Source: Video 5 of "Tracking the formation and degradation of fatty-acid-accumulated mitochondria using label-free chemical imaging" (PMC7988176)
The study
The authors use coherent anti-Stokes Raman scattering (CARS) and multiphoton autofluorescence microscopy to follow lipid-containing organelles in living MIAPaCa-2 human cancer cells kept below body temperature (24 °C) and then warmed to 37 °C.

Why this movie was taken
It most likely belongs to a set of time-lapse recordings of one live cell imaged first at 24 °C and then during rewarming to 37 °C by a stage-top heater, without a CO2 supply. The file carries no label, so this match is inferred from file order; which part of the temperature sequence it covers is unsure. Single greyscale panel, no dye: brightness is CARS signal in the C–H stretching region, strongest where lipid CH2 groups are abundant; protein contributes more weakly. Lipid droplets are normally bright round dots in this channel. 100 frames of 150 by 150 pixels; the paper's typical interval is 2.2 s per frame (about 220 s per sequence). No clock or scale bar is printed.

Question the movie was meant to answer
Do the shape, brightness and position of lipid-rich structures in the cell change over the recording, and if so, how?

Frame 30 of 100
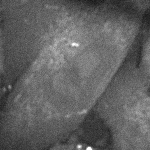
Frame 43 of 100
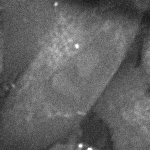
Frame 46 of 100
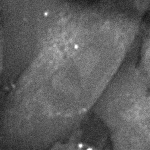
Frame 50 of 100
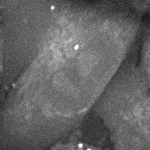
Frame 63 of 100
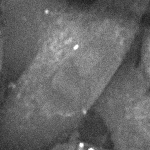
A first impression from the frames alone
Lipid-rich rods collapse one by one, within a step or two, into lasting compact bodies. Seen: the rod beside the nucleus is arched at frame 29 and a short intense body at 30. The outermost rod is faint at 32 and a dot at 34. The rod across the nucleus is a short rod at 51 and a dot at 54. The opposite-edge rod shortens and brightens between 94 and 95. The first three stay compact to the end, while the fourth is still a flexing short rod. Established: lipid synthesis cannot act in about 2 s, and ordinary lipid droplets are round because of surface tension, so a lipid-dense rod needs something to hold it elongated. Inference: each rod is kept out of its rounded shape by an internal scaffold, ordered lipid or external tension, and gives way when its own threshold is crossed. The asynchrony argues against one cell-wide switch acting at a single instant. Tipping end-on could mimic one event, but is less likely to explain three lasting ones.

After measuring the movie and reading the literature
Fat-rich rods snap into dots after warming
In one chilled cancer cell being rewarmed, three of four fat-rich rods (probably mitochondria) shorten one at a time into lasting bright dots within this movie and the fourth only partly, an event the source paper already reports and plots.

The event is real and is the paper's own result. The tests that would settle its cause cannot be run here: there is no z-stack, no membrane-potential dye, no constant-temperature control of equal length, and only one cell.

In a MIAPaCa-2 cell kept at 24 °C and then warmed, three of four thin lipid-rich rods become lasting dots, one after another. The rod beside the nucleus falls from 14.5 to 8.6 px between frames 29 and 30; the outermost becomes a 4 px dot between 33 and 34; the one across the nucleus goes from 13.0 to 5.8 px between 53 and 54. The fourth only shortens to about 13-17 px after frame 95. No drift or refocus accompanies the steps. Dots are still there in the same cell's later movies, and none of three rods in its earlier, 24 °C movie is ever compact in about 100 frames. One of those control rods does shorten to 0.59 of its length for a moment, so a single one-frame drop is not proof; persistence is.

Two details refine the first account. Only two of four rods become dots in one frame step; the rod beside the nucleus pauses as a short rod for about eight frames. And the rod across the nucleus looked like a dot at frame 15, then was a rod again by 17. Tipping end-on therefore happens, but for a frame or two.

Peak brightness rises at collapse while total signal does not. By one measure it is flat for one rod; by another it falls 16% and 21% for two rods. Existing material becoming compact is enough, and new lipid is not needed. Some loss from the focal plane is possible.

The best reading is that single lipid-loaded mitochondria round up. Their identity comes from labels in other cells. The idea that an internal support gives way is untested here and resembles what was proposed for uncoupled mitochondria that shorten without fission (PMC5762872). Separate thresholds are also untested; independent random timing would look the same. The authors suggest mitophagy. Warming is the likely trigger, but repeated laser exposure is not excluded.

Figure 4B-D prints these same moments with arrows in the same order, and the text states that all four become dots. What is left as new is only the measurement in four organelles of one cell, so interest is low.

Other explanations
1. Rods standing end-on: about 10% for all lasting dots. For: tipping occurs on this very rod. Yellow is a 4.9 px spot of peak 66 at frame 15 and a 10.3 px rod at 17. Total signal falls 16-21% across collapse, which a rod partly leaving the focal plane could also give. Against: that episode lasts 1-2 frames, whereas the dots last 47-67 frames and persist in Videos 6-8 while moving. Z-stacks are needed to exclude it.
2. Mitophagy (authors' suggestion): about 15% as cause of the collapse; it may follow it. For: dots overlap CYTO-ID Green in other cells (Fig 5). Against: a one-frame change seems too fast for engulfment (inference); authors could not follow the dye through a collapse.
3. Laser dose or heating as trigger: about 15-20%. For: same cell scanned repeatedly; no unscanned control; CARS photodamage known (PMC4208781, abstract only). Against: 3 of 3 Video 4 rods survive 100 scanned frames, though dose accumulates.
4. Different objects swapping through focus: <5%; arched intermediates are continuous in position.
5. New lipid or droplet fusion: <5%; total signal does not rise. CARS is not linear in concentration, so this is not a mass balance.
Rivals 2 and 3 are triggers and overlap with rounding, so figures do not sum to 100.

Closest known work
PMC7988176 (source, opened): same cell, same four events, same order; offers mitophagy rather than mechanical collapse, and no measurements of the change.
PMC5762872 (opened), the nearest other paper: CCCP-uncoupled mitochondria go from tube to globule without fission or fusion; short ones 'quickly shortened'; most changes start within tens of seconds and finish in minutes; read as collapse of structural support. Differs in drug trigger, dye imaging, no lipid signal, most mitochondria affected.
PMC12211560 (opened): model where inner-membrane folding elongates mitochondria, with live tube-to-sphere data; no temperature or lipid loading.
PMC8802553 (opened): cold below 21 °C fragments mitochondria into blobs and donuts; rewarming re-fuses them; other cell type, longer cold.
PMC5686174 (opened): 4 °C disperses the mitochondrial network of human kidney cells; no single-organelle collapse found in the passages read.
Left as new: only the numbers (2 of 4 rods in one frame step, 1 of 4 in two stages, no rise in total signal in 2 of 2 measured).

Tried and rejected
First automatic tracker wandered and merged background; replaced by guided tracking. The claim that total signal is unchanged was narrowed to 'does not rise' after an object-following aperture gave falls of 16% (yellow) and 21% (blue). Red and green flux too weak to use. Drift, refocus and brightness jumps rejected. Video 3 rejected as a control (another field). In the eight literature searches I saw no other report of lipid-loaded mitochondria collapsing to dots; this covers titles and abstracts only.

